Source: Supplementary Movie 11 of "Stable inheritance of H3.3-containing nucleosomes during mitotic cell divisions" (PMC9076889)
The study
The authors pulse-label SNAP-tagged histones H3.1 and H3.3 in living mouse embryonic stem cells, follow the old (parental) histones in individual cells over a cell cycle, and compare wild type with cells mutated in replisome components or histone chaperones.

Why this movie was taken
It is the Pole3 knockout in a set that also includes wild type and other mutants. Pole3 is a subunit of the leading-strand DNA polymerase epsilon. The cells carry a SNAP tag on H3.3, expressed from the endogenous H3f3b gene. They were labelled with the fluorescent SNAP substrate TMR for 30 min, washed, and incubated for at least 4 h more before imaging. Red is TMR, so it marks H3.3-SNAP present at labelling, not H3.3 made later. Single panel, no other marker. Per the methods, frames are maximum projections of a z-series (3 µm steps, 21 µm depth) from a spinning-disk microscope, taken every 20 min during 16 h sessions; no clock is printed. Scale bar 10 µm.

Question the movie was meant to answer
In a cell lacking Pole3, what happens to the amount and distribution of old H3.3 over the cell cycle?

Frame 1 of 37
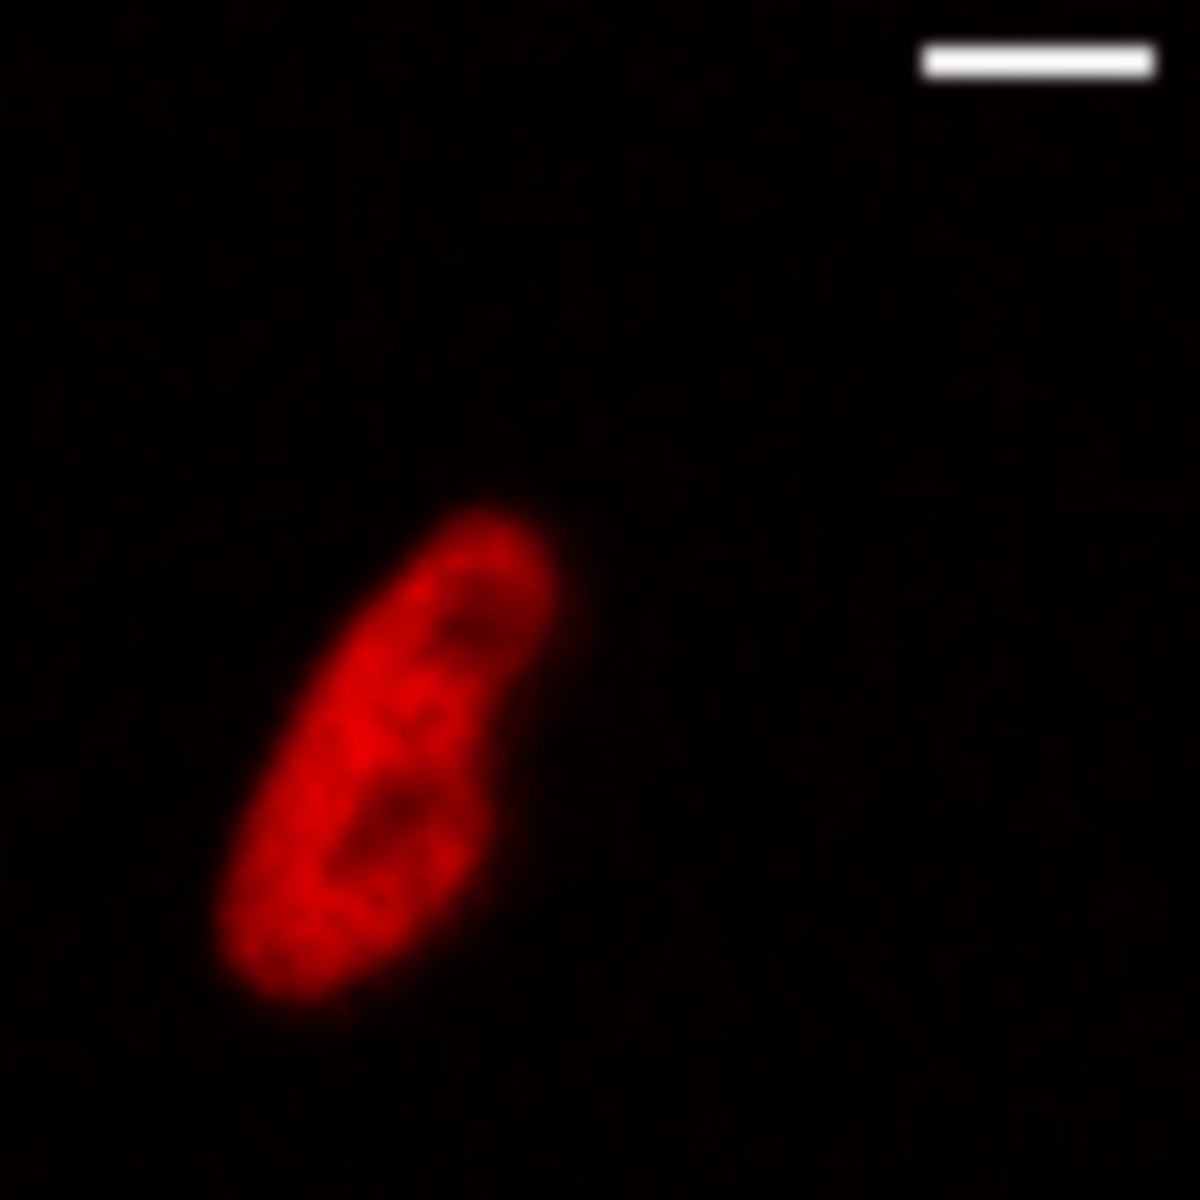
This mouse embryonic stem cell carries a nucleus in interphase, and its TMR-labelled H3.3 is the old histone pool, already at least four hours past labelling. The H3.3 sits in nucleosomes, mostly deposited independently of replication, by HIRA at active genes and DAXX–ATRX at repeats in other work. When a replication fork passes, parental H3–H4 must be caught and handed to the daughter strands. Pole3, with Pole4, binds H3–H4 and helps pass them to the leading strand; without it, old histones are known to favour the lagging strand. Whether any are also lost from chromatin is what this knockout cell can test, since H3.3 made after labelling stays dark and cannot refill the signal. Division should also roughly halve the pool per daughter.

At the start the old H3.3 is abundant and confined to the nucleus, with almost none in the cytoplasm, as expected if it is chromatin-bound. It fills the nucleoplasm in a fine, uneven texture and thins over two large regions, probably nucleoli, which hold little chromatin. The smooth outline and lack of condensed chromosomes rule out mitosis, but without a replication marker G1, S and G2 cannot be told apart. The nucleus is elongated, about 22 µm long, and indented on one side, perhaps pressed by neighbours that are not visible here.

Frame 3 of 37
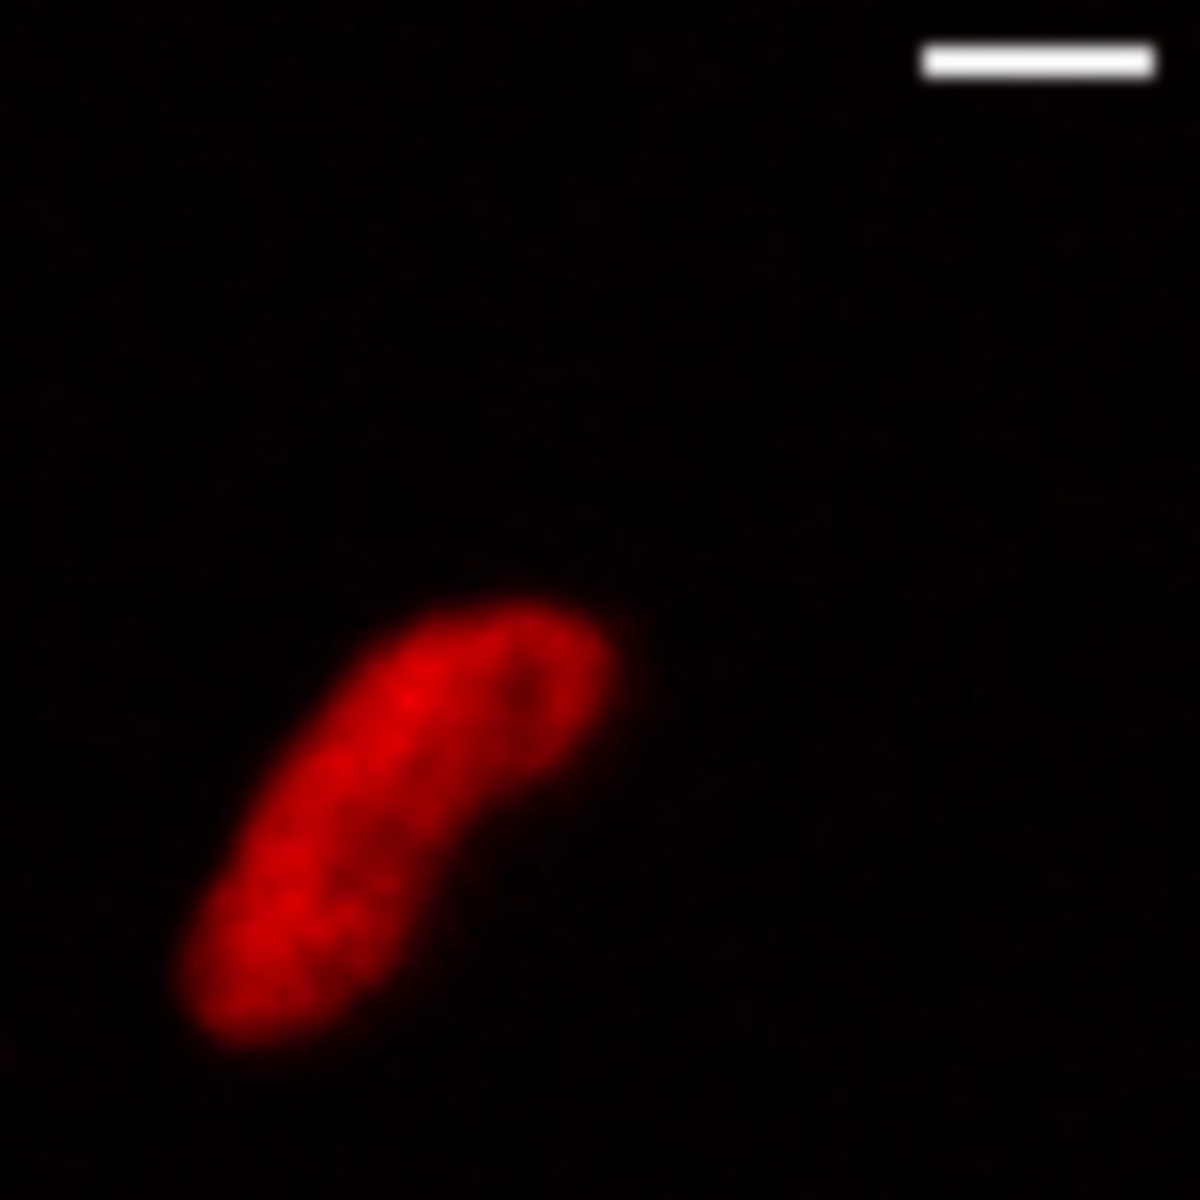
The cell keeps its old H3.3 over these 40 minutes while its nucleus moves and bends. The label stays nuclear and about as strong as at the start; a slight dip midway recovers, and because H3.3 made after labelling is dark, that recovery cannot be new histone and is more likely focus or geometry. So any loss through turnover or passing forks is too small to see here, though the cell may not be replicating at all.

The nucleus shifts by a few micrometres, narrows and curves more strongly around its indented side. Cytoskeletal pulling or pressure from unlabelled neighbours in the colony probably drives this. The larger, more central chromatin-poor region fades almost into its surroundings, while the one near the other end shrinks but persists. A nuclear tilt that puts chromatin over the nucleolus in this projection would explain that better than nucleolar breakdown, since the chromatin remains finely textured and uncondensed, still in interphase.

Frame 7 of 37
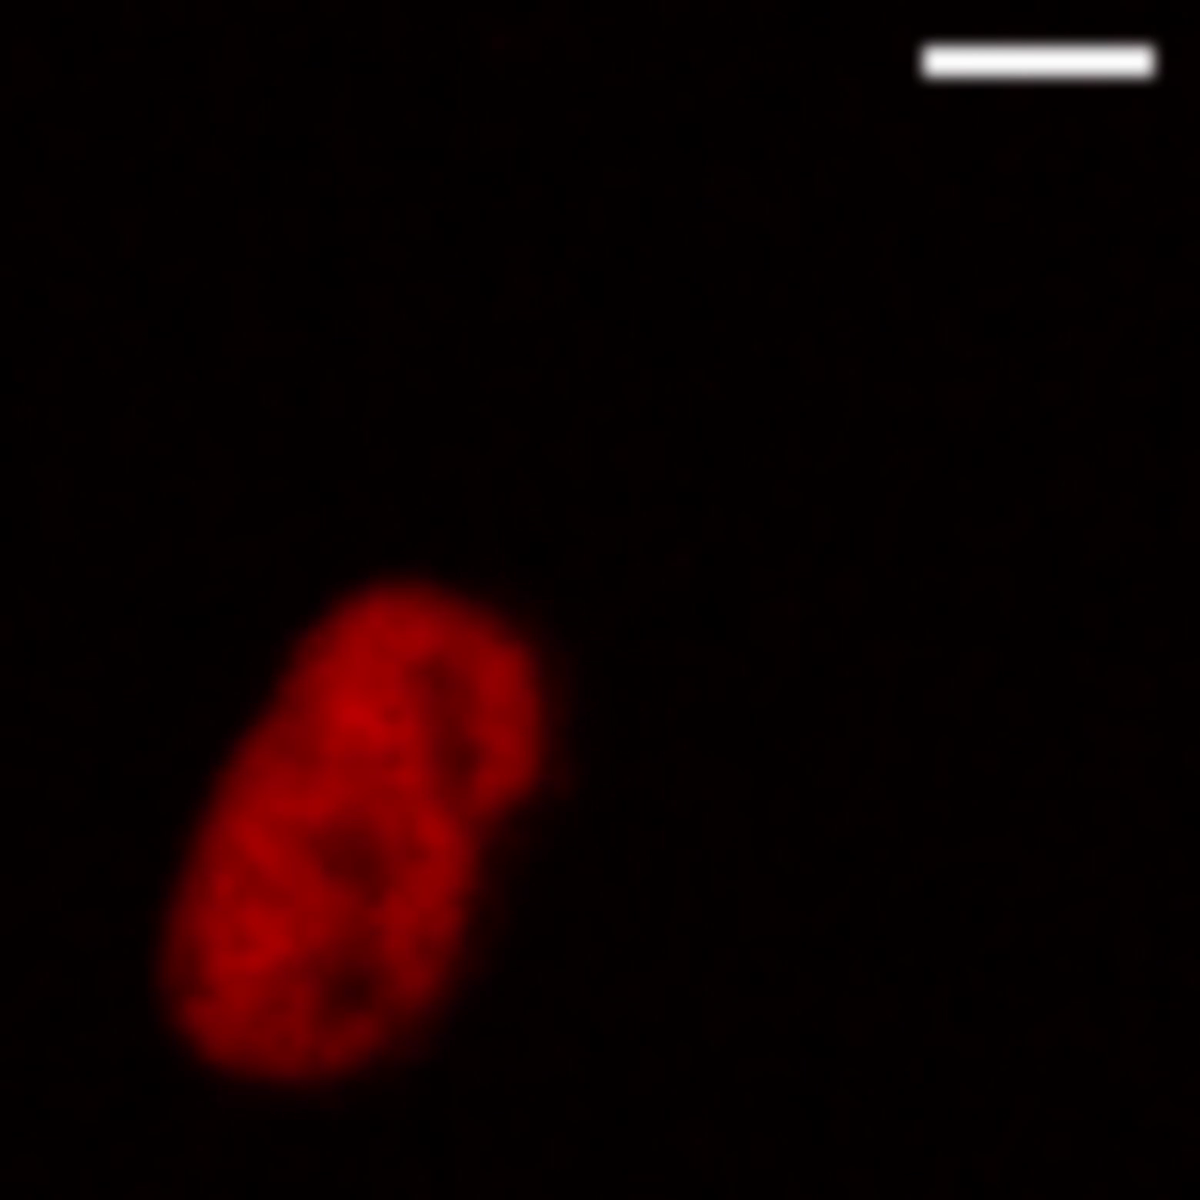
The nucleus broadens and partly straightens over these 80 minutes, so the old H3.3 is spread over a larger area and looks dilute. Its width grows from about 9 to 12 µm, with little change in length, and projected area rises by about 30%. Most of the widening comes between 20 and 40 minutes. The label dims by about a fifth over the interval, yet brightness summed over the nucleus is unchanged. That fits flattening, turning or growth of the nucleus, and no net histone loss is needed. A maximum projection does not strictly measure total label, however, so a small loss or bleaching could be hidden. If the cell is in S phase, new unlabelled histones would also dilute the old ones as the chromatin doubles, but nothing here shows replication.

Three chromatin-poor regions are now clear, probably nucleoli, including the central one that had faded. Its return supports the earlier idea that overlying chromatin hid it. The old H3.3 stays nuclear and finely textured, without mitotic condensation.

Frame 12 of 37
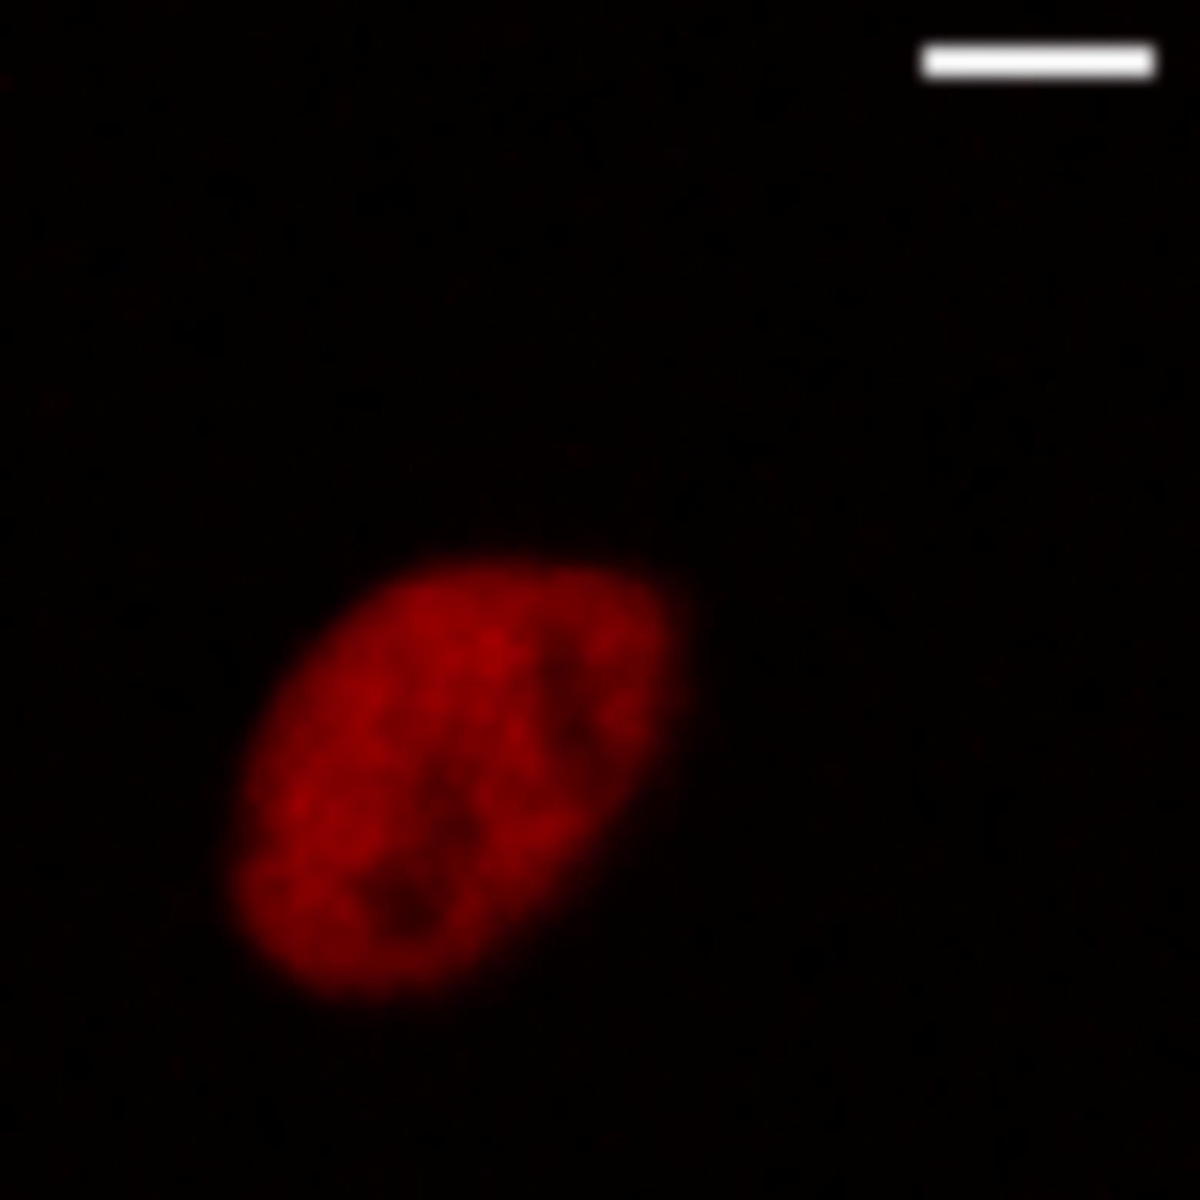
The nucleus rounds out over these 100 minutes while keeping its old H3.3 in uncondensed interphase chromatin. The indentation persists for the first 40 minutes, then fills in and is gone by 80 minutes. The change is abrupt at the end: between 60 and 80 minutes the long axis swings by about 20° and the nucleus takes most of its widening, from about 12 to 14–15 µm overall. Release of a local squeeze, with cytoskeletal pulling or a shifting neighbour turning the nucleus, would explain so sudden a change; growth during S phase could add to the widening but would be slower.

The label dims by roughly a tenth as the projected area grows by about the same fraction, so spreading of the same pool again accounts for nearly all of it. Slow histone loss or bleaching remains possible, but no abrupt loss or cytoplasmic release is seen.

Two chromatin-poor regions, the central one and the one near the end of the nucleus away from the third, draw together into one nearly continuous area, while the third stays separate. Nucleoli can fuse in interphase, but overlap in the projection as the nucleus turns could look the same.

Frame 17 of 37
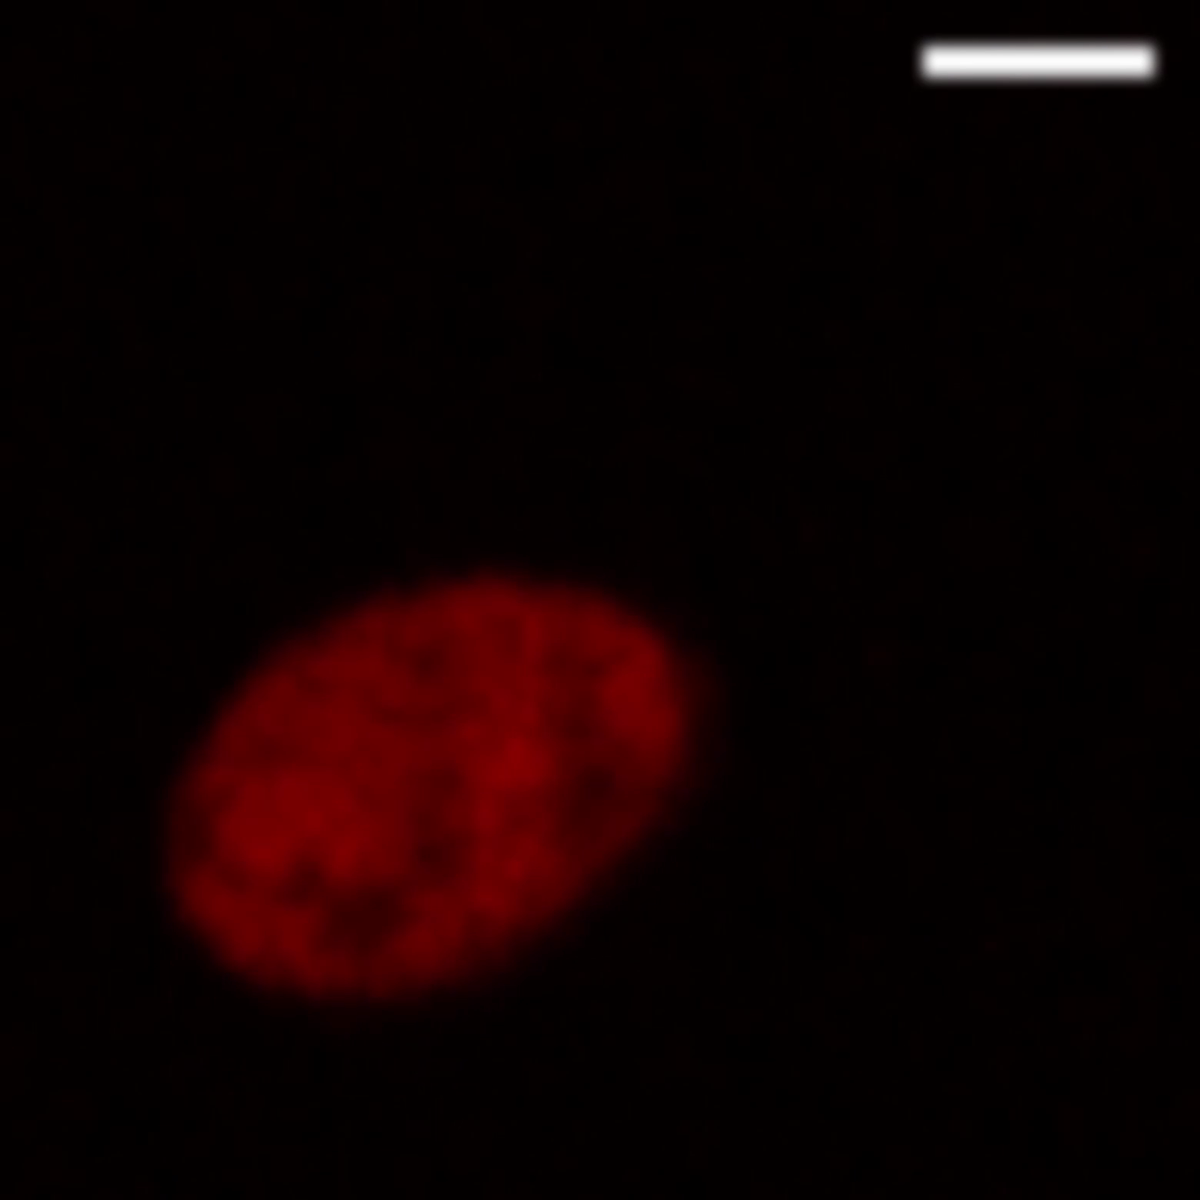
The nucleus ends this 100-minute interval larger and more oval, with its old H3.3 spread more thinly through interphase chromatin. It first tapers at one end, bends briefly around a shallow notch at 60 minutes, then rounds out again while its long axis turns by about 15–20°. Such reversible bending and turning fits shifting external or cytoskeletal forces, while the gain in projected area, roughly a seventh, could be flattening or S-phase growth.

The label dims by about the same fraction, mostly in the last 20–40 minutes, leaving only a few per cent that the area gain does not explain. Old H3.3 may be diluted by unlabelled histones as chromatin duplicates, or slowly lost through turnover; bleaching or a changed projection could also contribute. No cytoplasmic release appears, so if histones are leaving chromatin, they do not visibly accumulate there.

The two chromatin-poor regions that seemed to join separate clearly by 60 minutes, so overlap is likelier than nucleolar fusion. Extra small thin patches appear at the end, but the chromatin is hardly more mottled overall and shows no condensed chromosomes.

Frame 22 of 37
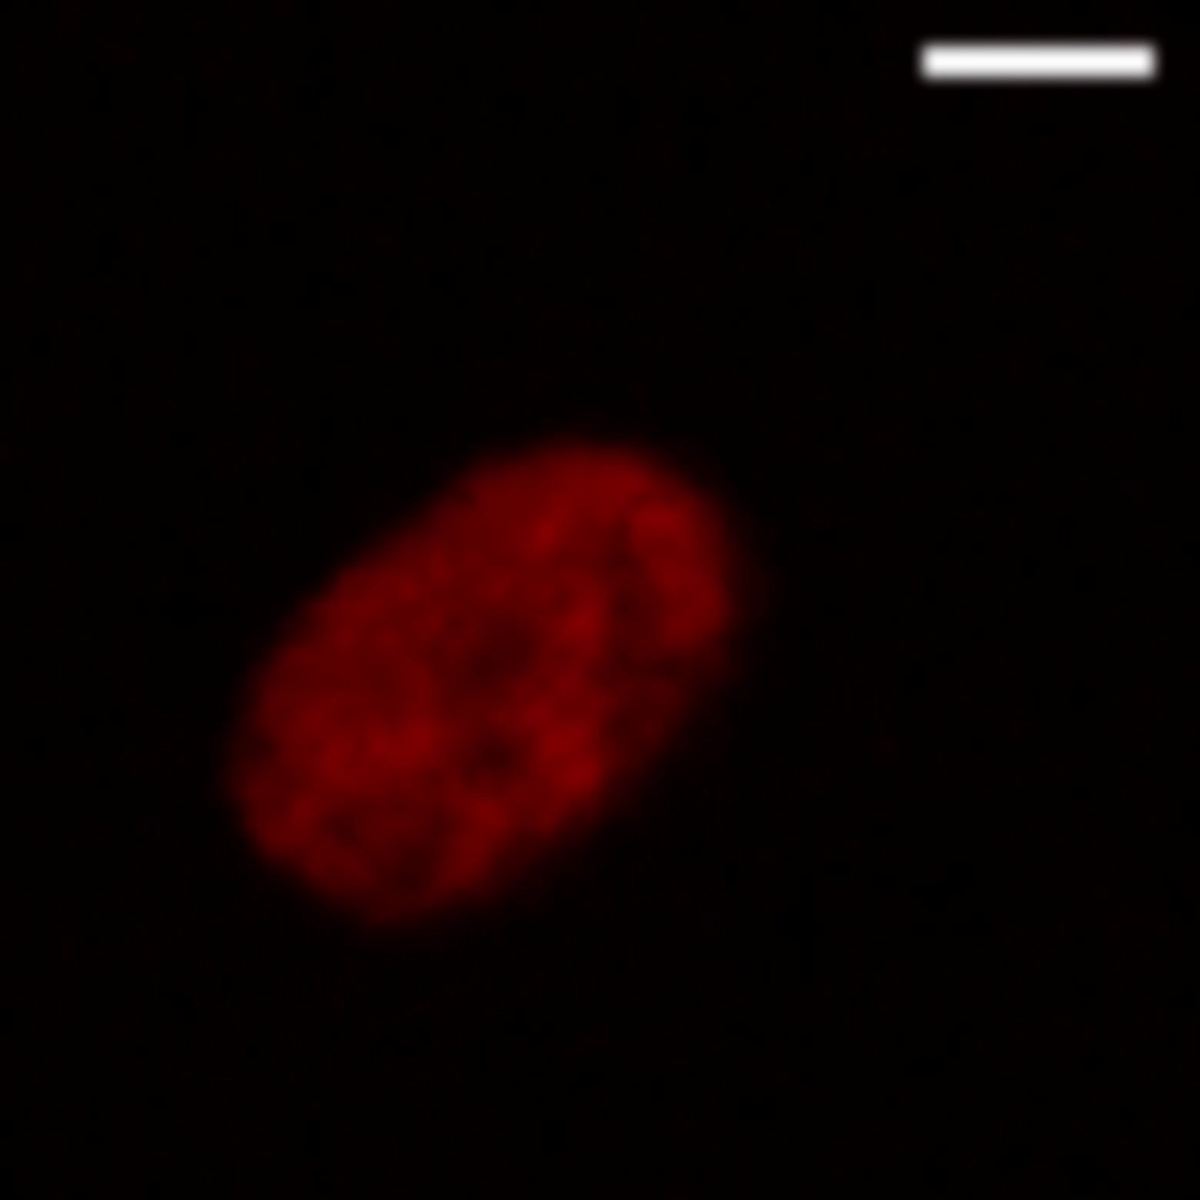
The cell moves and turns its whole nucleus over these 100 minutes while holding its old H3.3 in uncondensed interphase chromatin. For the first 40 minutes the nucleus stays roughly in place; then its long axis swings about 20–30° and it travels around 5 µm, fastest near the end. The chromatin-poor band near its leading end turns with the outline, so this is rotation and translocation of the nucleus rather than mere reshaping, probably driven by cell migration or cytoskeletal pulling.

The label changes little overall, and projected area is about steady or slightly smaller, so the late dimming in the previous interval does not develop into a clear decline. That argues against rapid loss of old histones, but slow loss remains possible. Whether forks are active is still unknown. The central and lower chromatin-poor regions blur and reappear at different depths of contrast, consistent with nucleoli seen through changing amounts of overlying chromatin; the mottling shows no sustained trend.

